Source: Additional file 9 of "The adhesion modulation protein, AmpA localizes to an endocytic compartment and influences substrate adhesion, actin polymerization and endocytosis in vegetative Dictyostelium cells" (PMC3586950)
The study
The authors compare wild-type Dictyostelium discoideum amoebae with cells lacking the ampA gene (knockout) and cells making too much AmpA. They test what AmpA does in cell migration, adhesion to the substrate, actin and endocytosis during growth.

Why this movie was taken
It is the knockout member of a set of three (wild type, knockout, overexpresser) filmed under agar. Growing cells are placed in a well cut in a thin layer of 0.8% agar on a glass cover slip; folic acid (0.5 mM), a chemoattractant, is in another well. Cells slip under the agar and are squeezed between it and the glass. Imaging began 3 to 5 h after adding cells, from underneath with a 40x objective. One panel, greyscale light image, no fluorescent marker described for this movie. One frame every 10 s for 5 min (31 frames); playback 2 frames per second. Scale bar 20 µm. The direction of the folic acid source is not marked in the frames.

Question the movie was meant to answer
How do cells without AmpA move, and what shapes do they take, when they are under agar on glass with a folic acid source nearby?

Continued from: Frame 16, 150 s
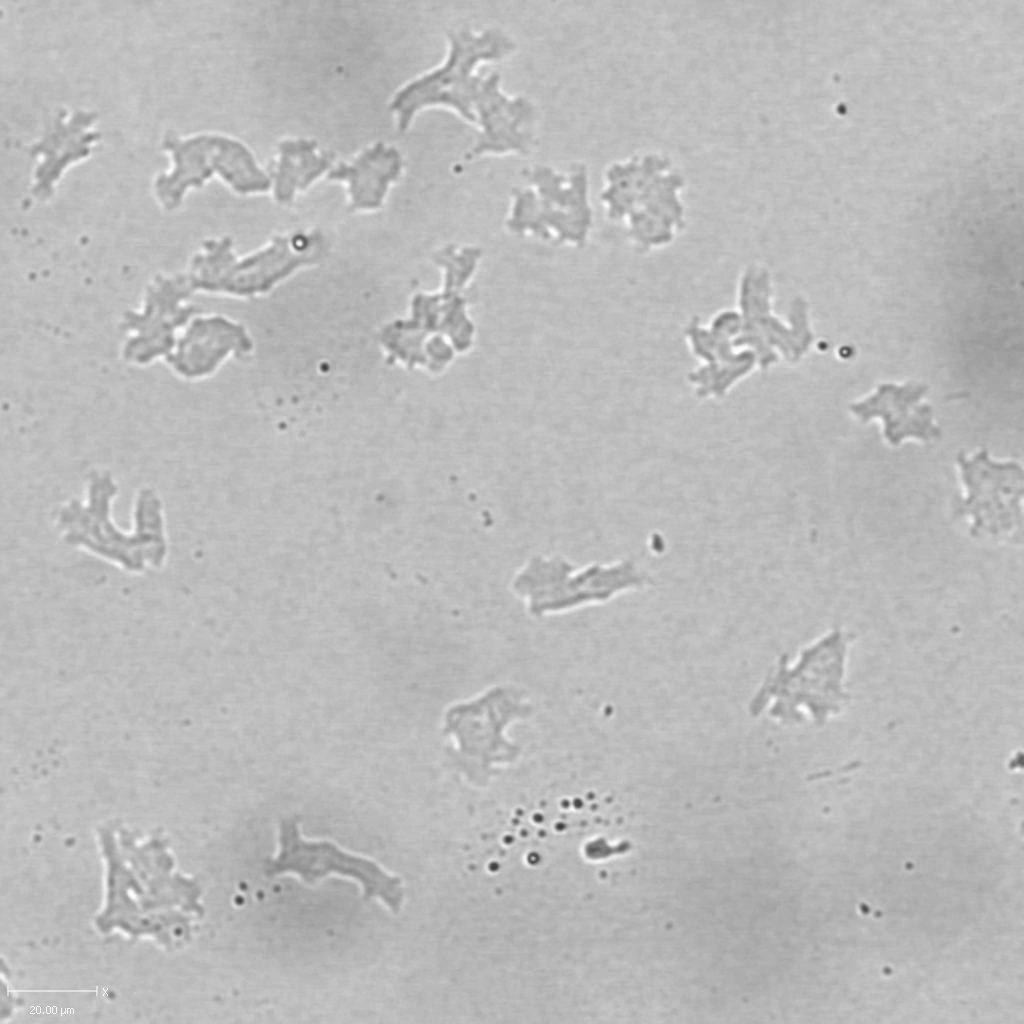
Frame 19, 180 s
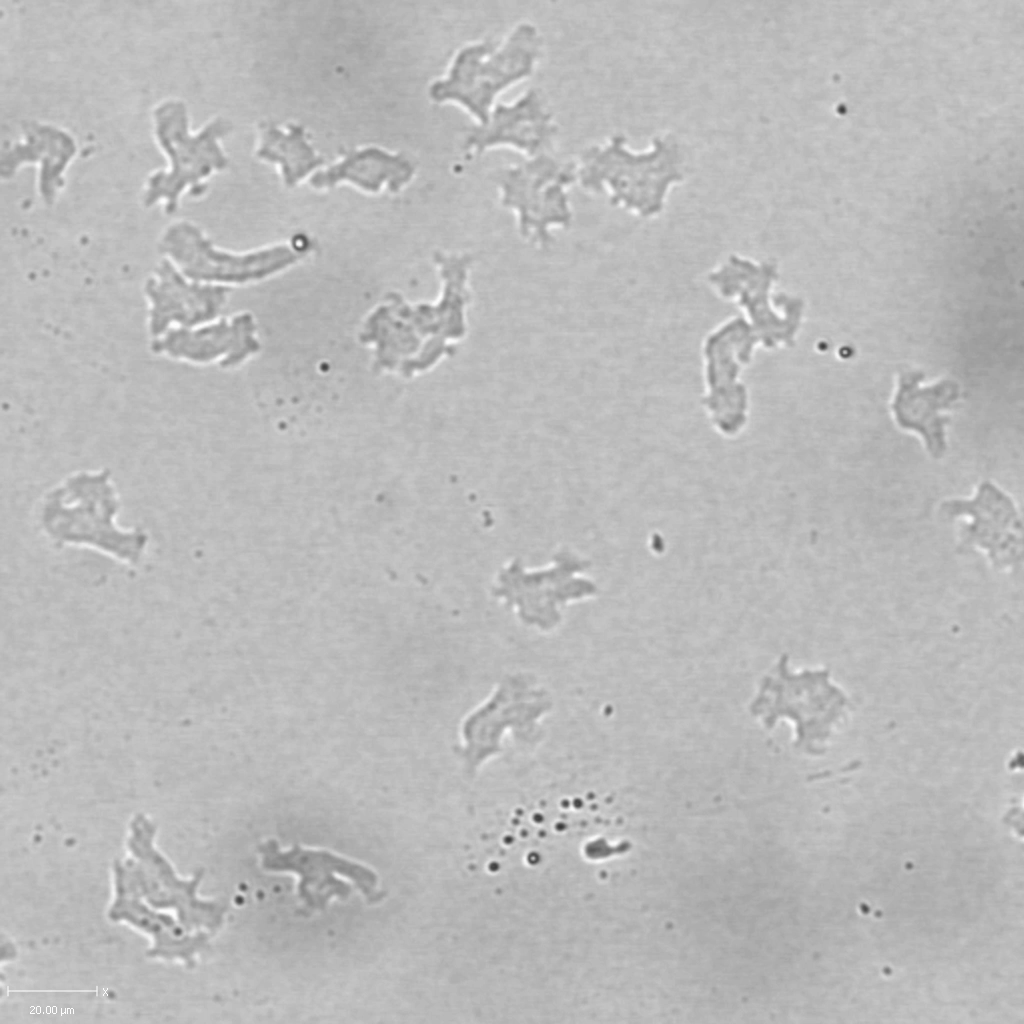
Several knockout cells settle contests between ends by withdrawing one, so AmpA is not needed to pick a single front. The two-armed cell near the left edge loses its inner arm by 170 s and broadens at the opposite side. The central cell pulls in its rear by about 10 µm but gains only about 4 µm in front, so rear contraction outpaces new protrusion. The arched cell instead withdraws the lobe at one end by about 6 µm and a few micrometres at the other, and sends a lobe from its flank, probably a new actin-driven front.

The ragged lower-right cell withdraws its upper end by about 9-10 µm and moves over the rod on the glass, which is now mostly hidden with only its tip showing; the cell has projections all round and has not chosen a single front.

The round outlines open within 10-20 s into curved lobes of neighbouring edges, which weakens the engulfing-cup idea. Headings still differ: the central cell moves opposite to the lower-centre and far-right cells.

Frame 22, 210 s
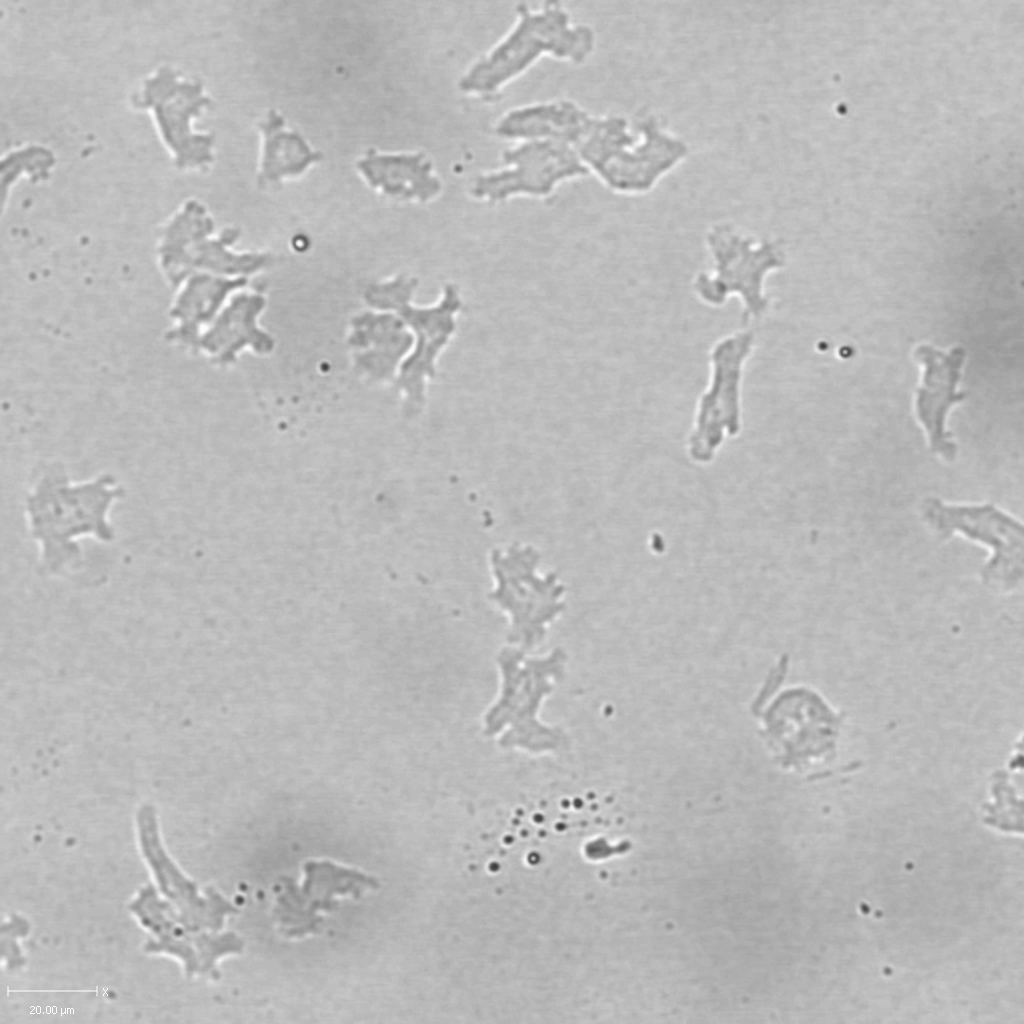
Knockout cells are completing full cycles of protrusion and rear release, and some travel clear of neighbours. The right-hand cell of the small upper-left pair breaks contact by 190 s, then draws in its rear by about 10 µm while its front gains about 6 µm. The topmost cell also leaves its neighbour, moving a different way, while the left-edge cell withdraws an arm and shifts the opposite way. Headings therefore stay mixed, with no common folate guidance apparent.

Contacts still turn over: the two centre cells meet as others part. In the curled pair left of centre, a clear boundary now shows one cell bending around another. It pulls in its upper arm while extending a lower process by about 9 µm, so this is not engulfment.

The ragged lower-right cell rounds up on its upper side and slides off the rod, which reappears at its original place and length. The cell therefore crossed an obstacle on the glass without leaving a process behind or visibly moving the object.

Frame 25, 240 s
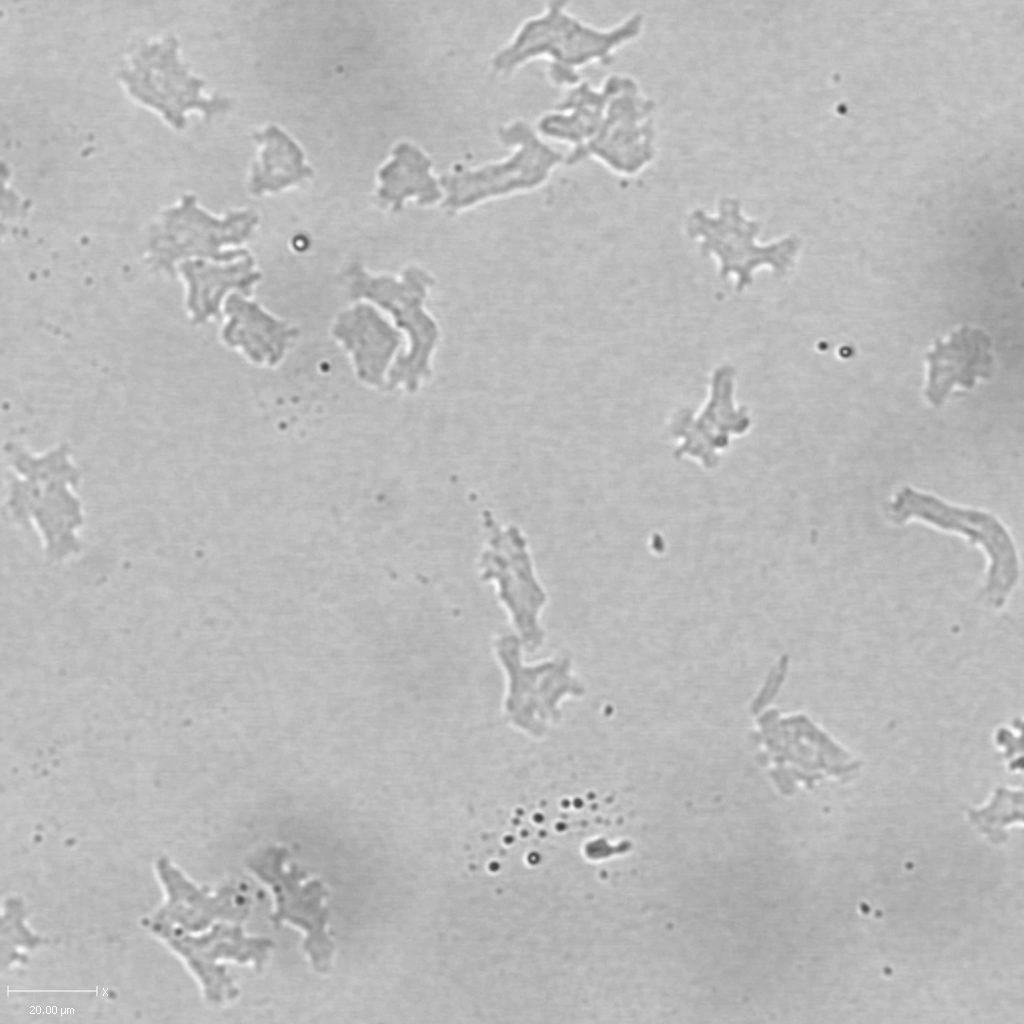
The knockout cells repeatedly convert rear release into polarity, but each keeps its own direction. The long arm in the lower-left pair draws in by about 12 µm, about two thirds of it within the first 10 s, consistent with sudden detachment under cortical tension or a burst of contraction. The right-hand cell withdraws its tapered rear by about 12 µm while its opposite end broadens and advances about 4 µm. The topmost cell pulls in one end and extends the other, whereas an elongated cell below it advances roughly the opposite way until it meets a small neighbour at 240 s. Folate guidance remains unapparent.

In the curled pair, the inner cell lengthens beside the bent outer cell and keeps a distinct boundary, again arguing against engulfment.

The ragged lower-right cell moves several micrometres further from the rod and spreads over a pair of thin marks that have also stayed fixed on the glass, so small obstacles do not stop these cells.

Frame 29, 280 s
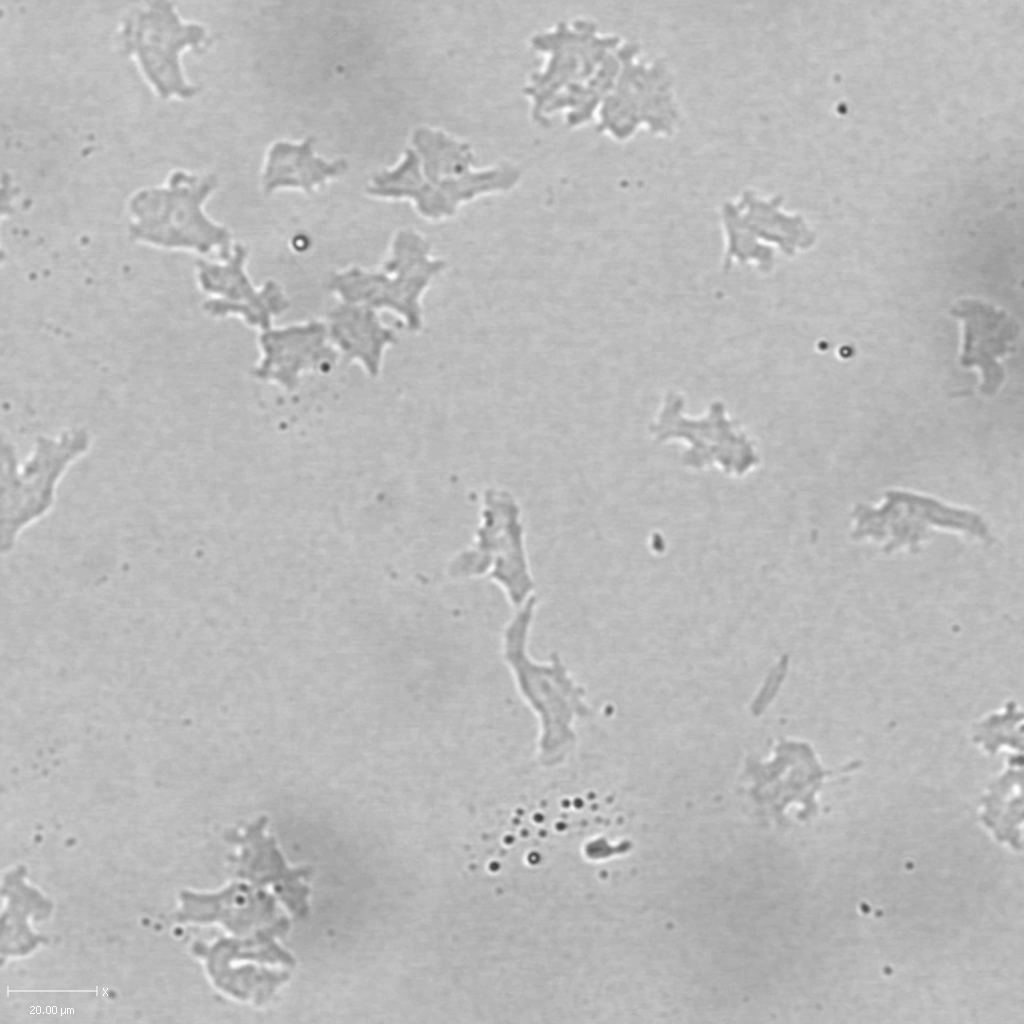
The knockout cells can hold a polarised shape while they move, and a long rear still comes free without AmpA. The curved cell at right draws in its tail by about 15 µm, more than half within the first 10 s, while its opposite end advances about 8 µm and spreads into a ragged front. Contraction probably pulls the rear in, and branched actin probably builds the broad edge, though no marker here separates actin-driven protrusion from pressure-driven blebs. The far-right cell above it moves the other way, so shared folate guidance is still not apparent.

Cell contacts may also transmit pull. The two centre cells stay joined tip to tip as the upper withdraws about 9 µm, and the lower cell's arm follows and thins. Adhesion could be dragging it, though active extension would look similar.

The outer curled cell withdraws its lower process by about 14 µm and unwraps, while its inner neighbour meets another cell by 270 s. Crowding also builds up: the topmost cell closes on the cells below it into one cluster by 260 s. The ragged lower-right cell moves clear of the rod altogether.

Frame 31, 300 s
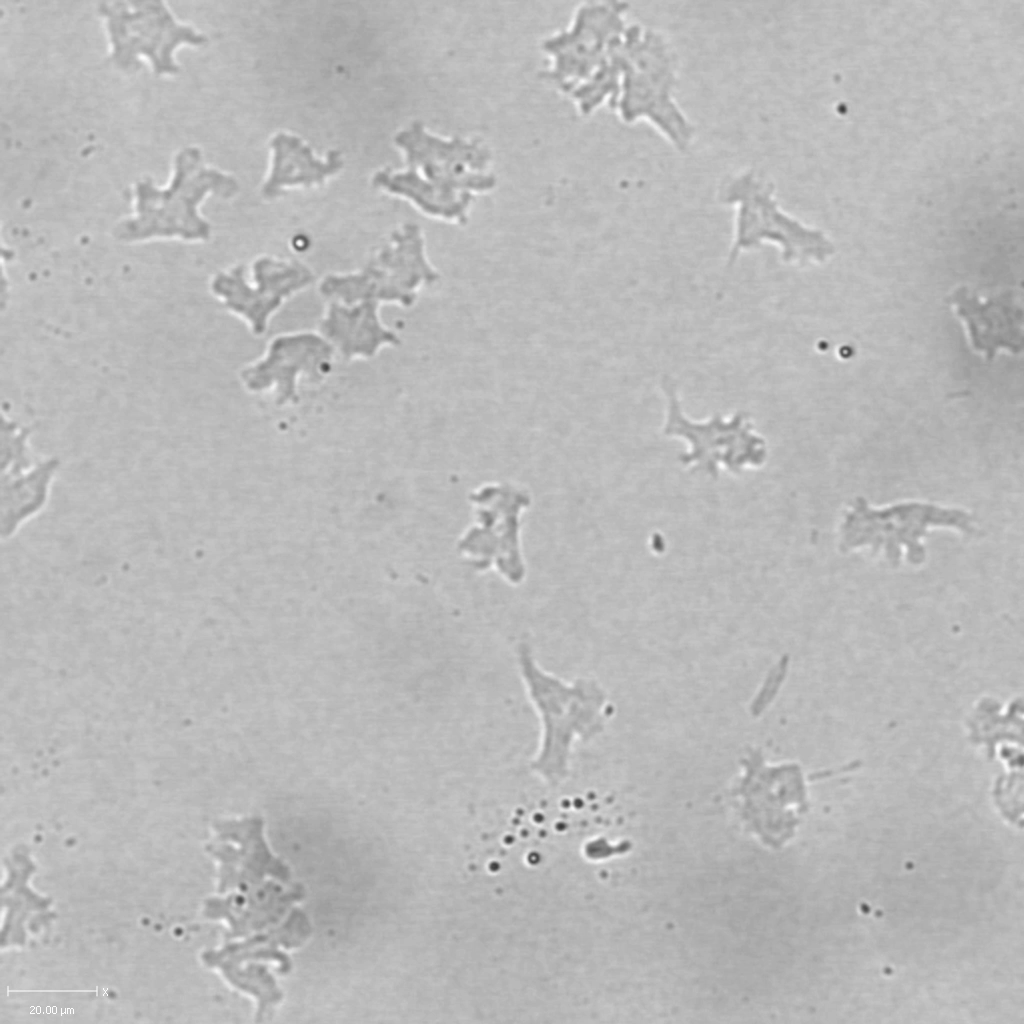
The knockout cells end the sequence still breaking contacts, pulling in rears and choosing individual directions. The two centre cells part by 290 s, and their facing ends draw back to leave a gap of about 14 µm by 300 s. The lower cell's arm loses about 6 µm in the first 10 s and about 4 µm in the next, while its far end gains about 4 µm. Recoil after a loaded contact failed would fit this, but so would ordinary rear contraction. In the upper-left chain, the small middle cell also comes free of both neighbours.

The curved cell still travels, gaining about 3 µm in front as its tail shortens by 4 µm. The far-right cell above withdraws its lower process by about 8 µm. Its ragged neighbour smooths but lengthens at two ends, so fronts still compete.

Over five minutes, these cells protrude, polarise and release without AmpA, yet show no common heading. Whether they do so faster or slower than normal needs the wild-type movie.

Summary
Dictyostelium normally crawls by building branched actin fronts (or, when compressed under agarose, pressure-driven blebs), gripping briefly and contracting its rear with myosin II, while folate receptors bias where fronts persist. Here the AmpA knockout cells stayed thin, with mostly ragged, multi-projection outlines. Arms grew, competed and withdrew throughout, and contests between ends were repeatedly settled by withdrawing one. Contacts formed and broke throughout, including a central contact lost by 290 s.

Travel did not switch on partway. In cells followed by hand, median displacement ran at about 9-10 µm/min from 0-80, 80-150, 150-210 and 210-300 s alike; single 20-30 s steps of a few micrometres only made it look modest.

One ragged lower-right cell moved past and over a rod about 14 µm long that kept its place from 0 to 300 s. The rod is most likely material on the glass, so no cell here was shown to be held by a long-lived anchored process.

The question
The movie answers partly. Without AmpA, cells under agar still protrude, polarise, free their rears and travel. Most are flat and irregular with several fronts (0, 60, 120 s); some become elongated, fan-shaped or tailed (210, 280, 300 s). Of 21 cells followed by hand for 100-300 s, 17 had net speeds of about 7-14 µm/min and four only about 1-4 µm/min, so most keep a direction for minutes. Positions are approximate where cells touch.

Directional response is not shown. The 21 net headings are not significantly aligned (mean resultant length 0.23, p about 0.3), though a weak bias could be missed; the folate source is unmarked and five minutes is short.

Whether speed, shape or adhesion is abnormal is not settled. Seven wild-type and eleven overexpressing cells followed the same rough way in the companion movies had median net speeds near 5 and 12 µm/min, against about 8 here. With one field per strain, a higher magnification for wild type and an assumed 10 s interval in both companions, these cannot rank the strains.

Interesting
1. Long processes sometimes withdraw abruptly: about 9 µm within 10 s by 120 s, about 8 µm within 10 s by 220 s, and more than half of a 15 µm tail within 10 s by 250 s. Adhesions may fail under tension, or contraction may surge. The speed is clear; the cause is not. Faster interference-reflection imaging with labelled myosin II, in both genotypes, would separate these.

2. Two touching cells drew back in opposite directions after parting (290-300 s), and one cell's arm had followed its neighbour by 280 s. Contacts may carry load and redirect polarity. This is one example, so confidence is low. Laser-cutting contacts, weakening adhesion, and scoring isolated against touching cells would test it.

3. Cells stretched between two ends often lost one (central cell, 120-180 s), but the arched cell instead drew back at both and protruded from its flank. Fronts may compete through membrane tension or limited actin regulators. Confidence is moderate for competition and low for mechanism. Tracking F-actin and PIP3 reporters while changing tension could distinguish them.

